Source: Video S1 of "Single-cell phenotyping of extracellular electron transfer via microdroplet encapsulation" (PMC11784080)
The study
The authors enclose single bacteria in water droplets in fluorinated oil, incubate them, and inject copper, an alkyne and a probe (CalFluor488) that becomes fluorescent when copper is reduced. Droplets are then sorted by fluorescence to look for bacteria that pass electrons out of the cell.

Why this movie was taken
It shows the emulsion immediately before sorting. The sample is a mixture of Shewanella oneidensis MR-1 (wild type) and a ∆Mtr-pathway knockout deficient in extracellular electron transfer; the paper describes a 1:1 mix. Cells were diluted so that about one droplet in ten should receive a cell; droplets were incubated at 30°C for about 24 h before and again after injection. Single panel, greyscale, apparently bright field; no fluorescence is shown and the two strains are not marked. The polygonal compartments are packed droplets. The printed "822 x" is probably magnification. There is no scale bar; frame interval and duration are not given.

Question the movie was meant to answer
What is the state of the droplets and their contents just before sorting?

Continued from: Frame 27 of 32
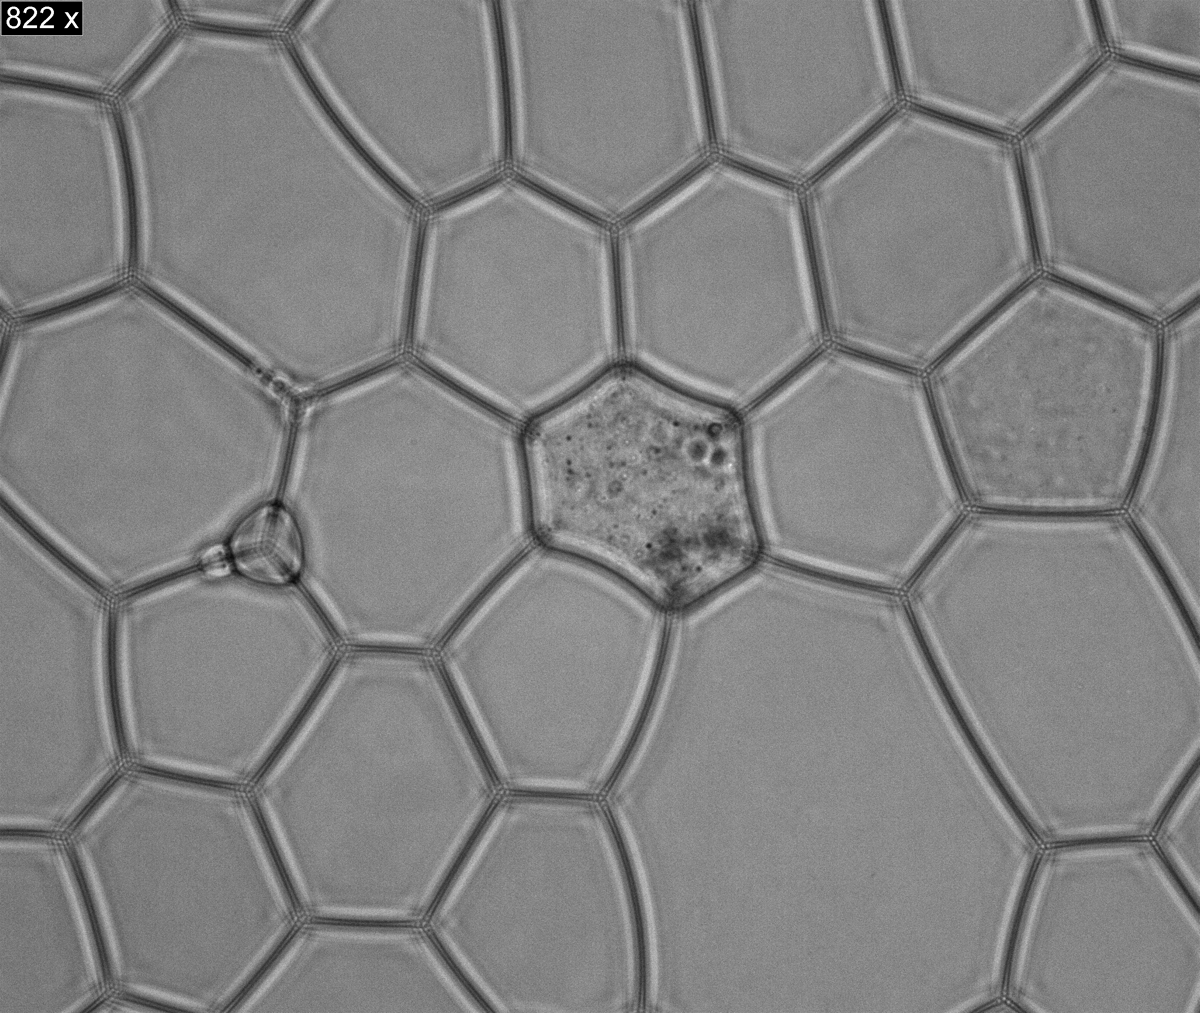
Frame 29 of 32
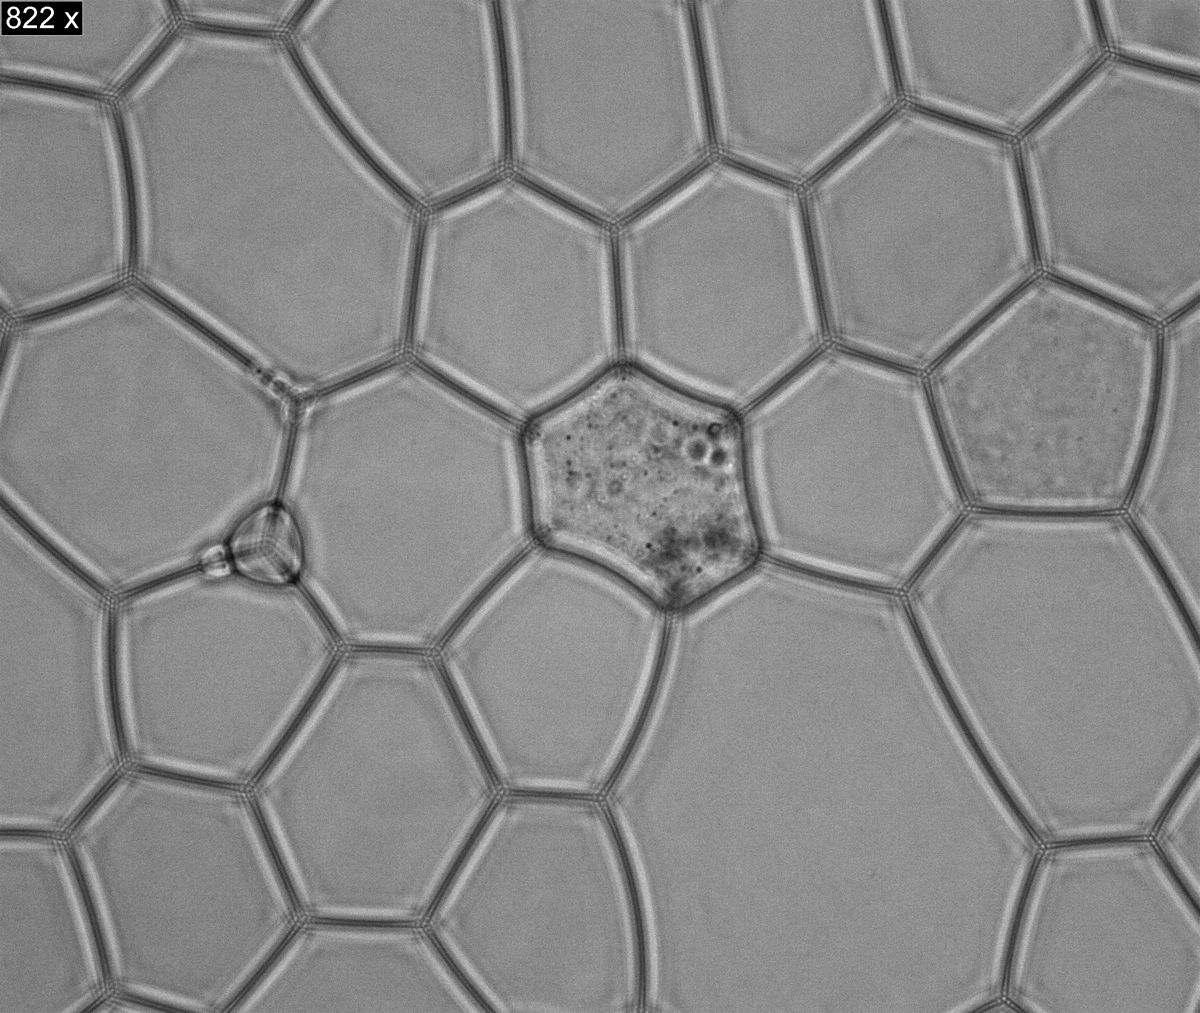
The cultures do not visibly change state over these frames. In the central droplet the aggregate and rounded bodies stay in register, granules wander by about a tenth of their width, and one of two granules beside the aggregate fades, as it would on leaving focus. The second droplet keeps most of its pattern, with only its faint specks shifting and no clumping.

Growth before the copper was added matters for recovery as well as for signal. If each visible population is clonal, sorting one droplet captures many copies of its founder's genotype. A few survivors of copper stress could then reseed a culture, and DNA from intact dead cells could still identify wild type or knockout. Regrowth would favour whichever sorted populations survive best, though, so strong copper reducers could be underrepresented if Cu(I) harms them. Reading DNA directly would lessen that bias but would weight crowded droplets more heavily. These frames show neither survival nor genotype, only that the visible populations are still enclosed for sorting.

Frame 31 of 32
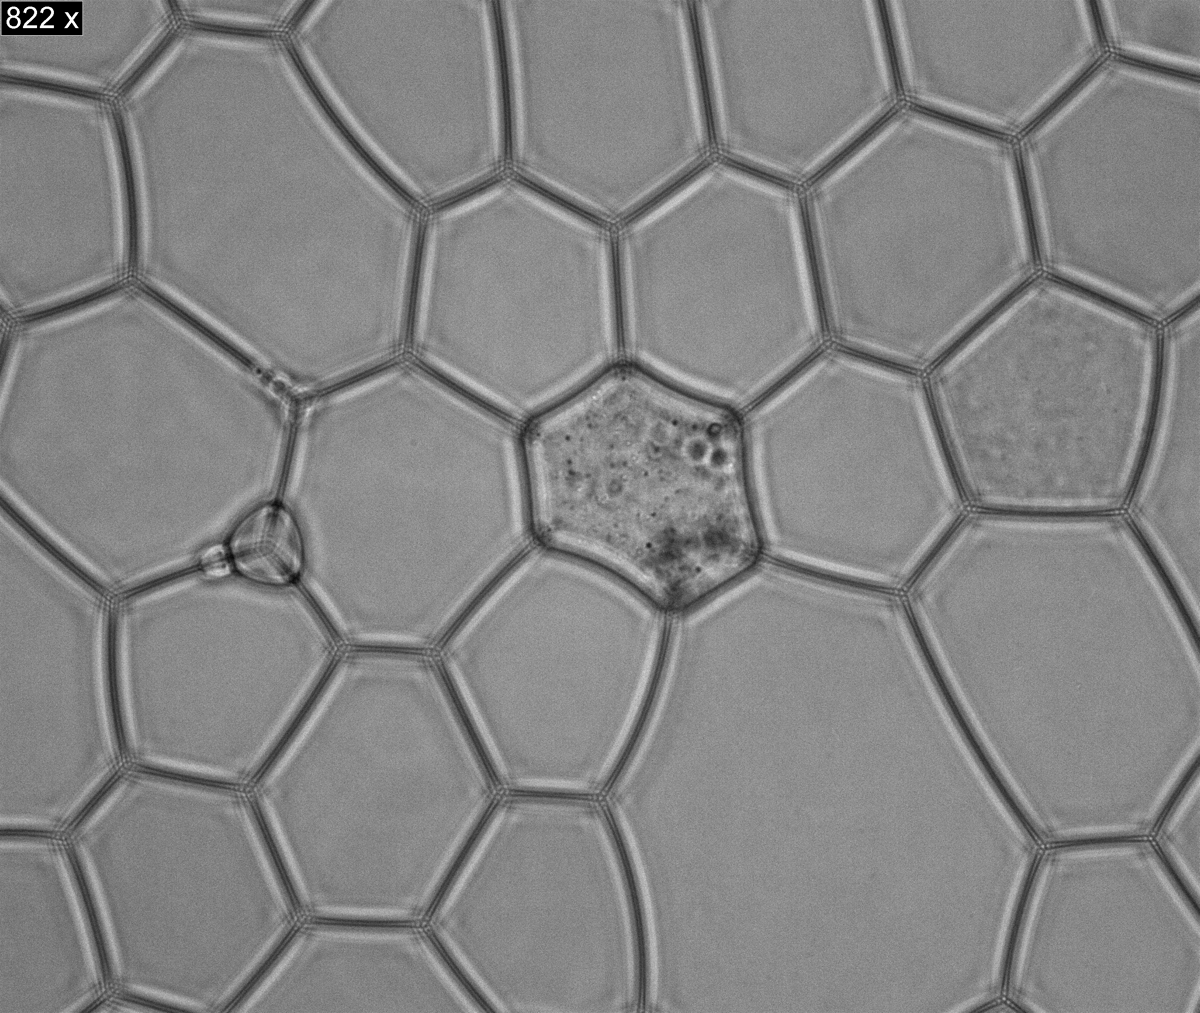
The cultures do not visibly change state over these frames. In the central droplet the aggregate and rounded bodies stay in register while granules wander slightly, and the second droplet keeps most of its pattern. Just before sorting, the emulsion therefore holds two enclosed populations, two larger droplets with a few faint, rod-like specks, and many apparently empty droplets.

Those empty droplets are useful to the assay. If injection reached them too, their fluorescence reports copper reduction by the medium and reagents alone. Knockout populations would add the reduction that cells manage without the Mtr pathway, through released thiols or other reductants, and wild-type populations would add Mtr-dependent electron export on top. The sorting threshold has to fall between the last two levels, not merely above the empty droplets, or it would select for growth instead of electron transfer. Droplets with only a few cells would probably fall near the empty level whatever their strain.

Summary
Each oil-bounded droplet is meant to isolate a founder and its descendants with copper, alkyne and probe. In wild-type *Shewanella*, the Mtr pathway carries respiratory electrons outside the cell, where they can reduce Cu(II) to Cu(I), the catalyst that switches on CalFluor488. The knockout should do this poorly. Without a time scale, only frame numbers can date events.

From frame 1 to 31, two of roughly thirty whole or partial droplets held an obvious population. The central one held a dark aggregate, rounded bodies and granules; the second held sparse, dispersed material. Two larger droplets, the largest and its right-hand neighbour, held a few faint, short, rod-like specks that slowly shifted, several of them turning as they went. The aggregate and main rounded bodies stayed in place. Granules among them wandered, their mean squared displacement growing nearly in proportion to elapsed frames, as Brownian motion predicts. The second droplet's coarse mottling largely persisted while its fine specks slowly changed. A few objects crept steadily one way: specks along the second droplet's lower film, and a granule beside the central droplet's lower wall. I saw no growth, division, lysis, leakage or merging, and no evident swimming, but creep along the films could be interfacial flow or slow cell movement.

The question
The movie answers partly. Just before sorting, the droplets are intact but uneven in size, with a few tiny ones at junctions. Most look empty, two hold particulate contents that are probably bacterial populations, one crowded and clumped, the other sparse and dispersed, and two more hold only a few specks. Frame 1 shows the two populations clearly, and frames 10, 17, 23 and 31 show that they last. Two to four in about thirty is compatible with the intended one in ten, but the sample is small and sparse cells could be missed. The movie does not show which strain each droplet holds, whether cells are alive, whether reagents reached every droplet, or whether copper was reduced.

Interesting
1. The two populations differ in density and clumping throughout. Growth timing, adhesion, copper stress or precipitate could explain this. The contrast is clear, but its cause is unknown and two droplets cannot establish a strain effect. Differently tagged strains, imaged before and after injection with live/dead staining, would test it.

2. Two larger droplets that look clear hold a few rod-like specks that wander and turn. They could be founders that hardly divided, or debris; their movement rules out marks in the optics. Such droplets would probably sort as dim whatever their strain. DNA staining would show whether they are cells.

3. Ringed, rounded bodies in the crowded droplet keep their places. The one near its corner looks solid early, while a small granule overlaps it, and ring-like from about frame 22, after the granule has come clear. They are probably not single healthy rods. Stressed cells, clusters, trapped oil or precipitate are possible, and focus could explain the change. Focal stacks with membrane, DNA and oil dyes, plus cell-free copper controls, would help.

4. Five of the crowded droplet's six walls bow inward, unchanged through the movie. Cells using solutes might have lost water to empty neighbours; packing or surface-active cell products could contribute, so my confidence is low. Tracking droplet volumes from encapsulation, with killed-cell controls, would separate these.

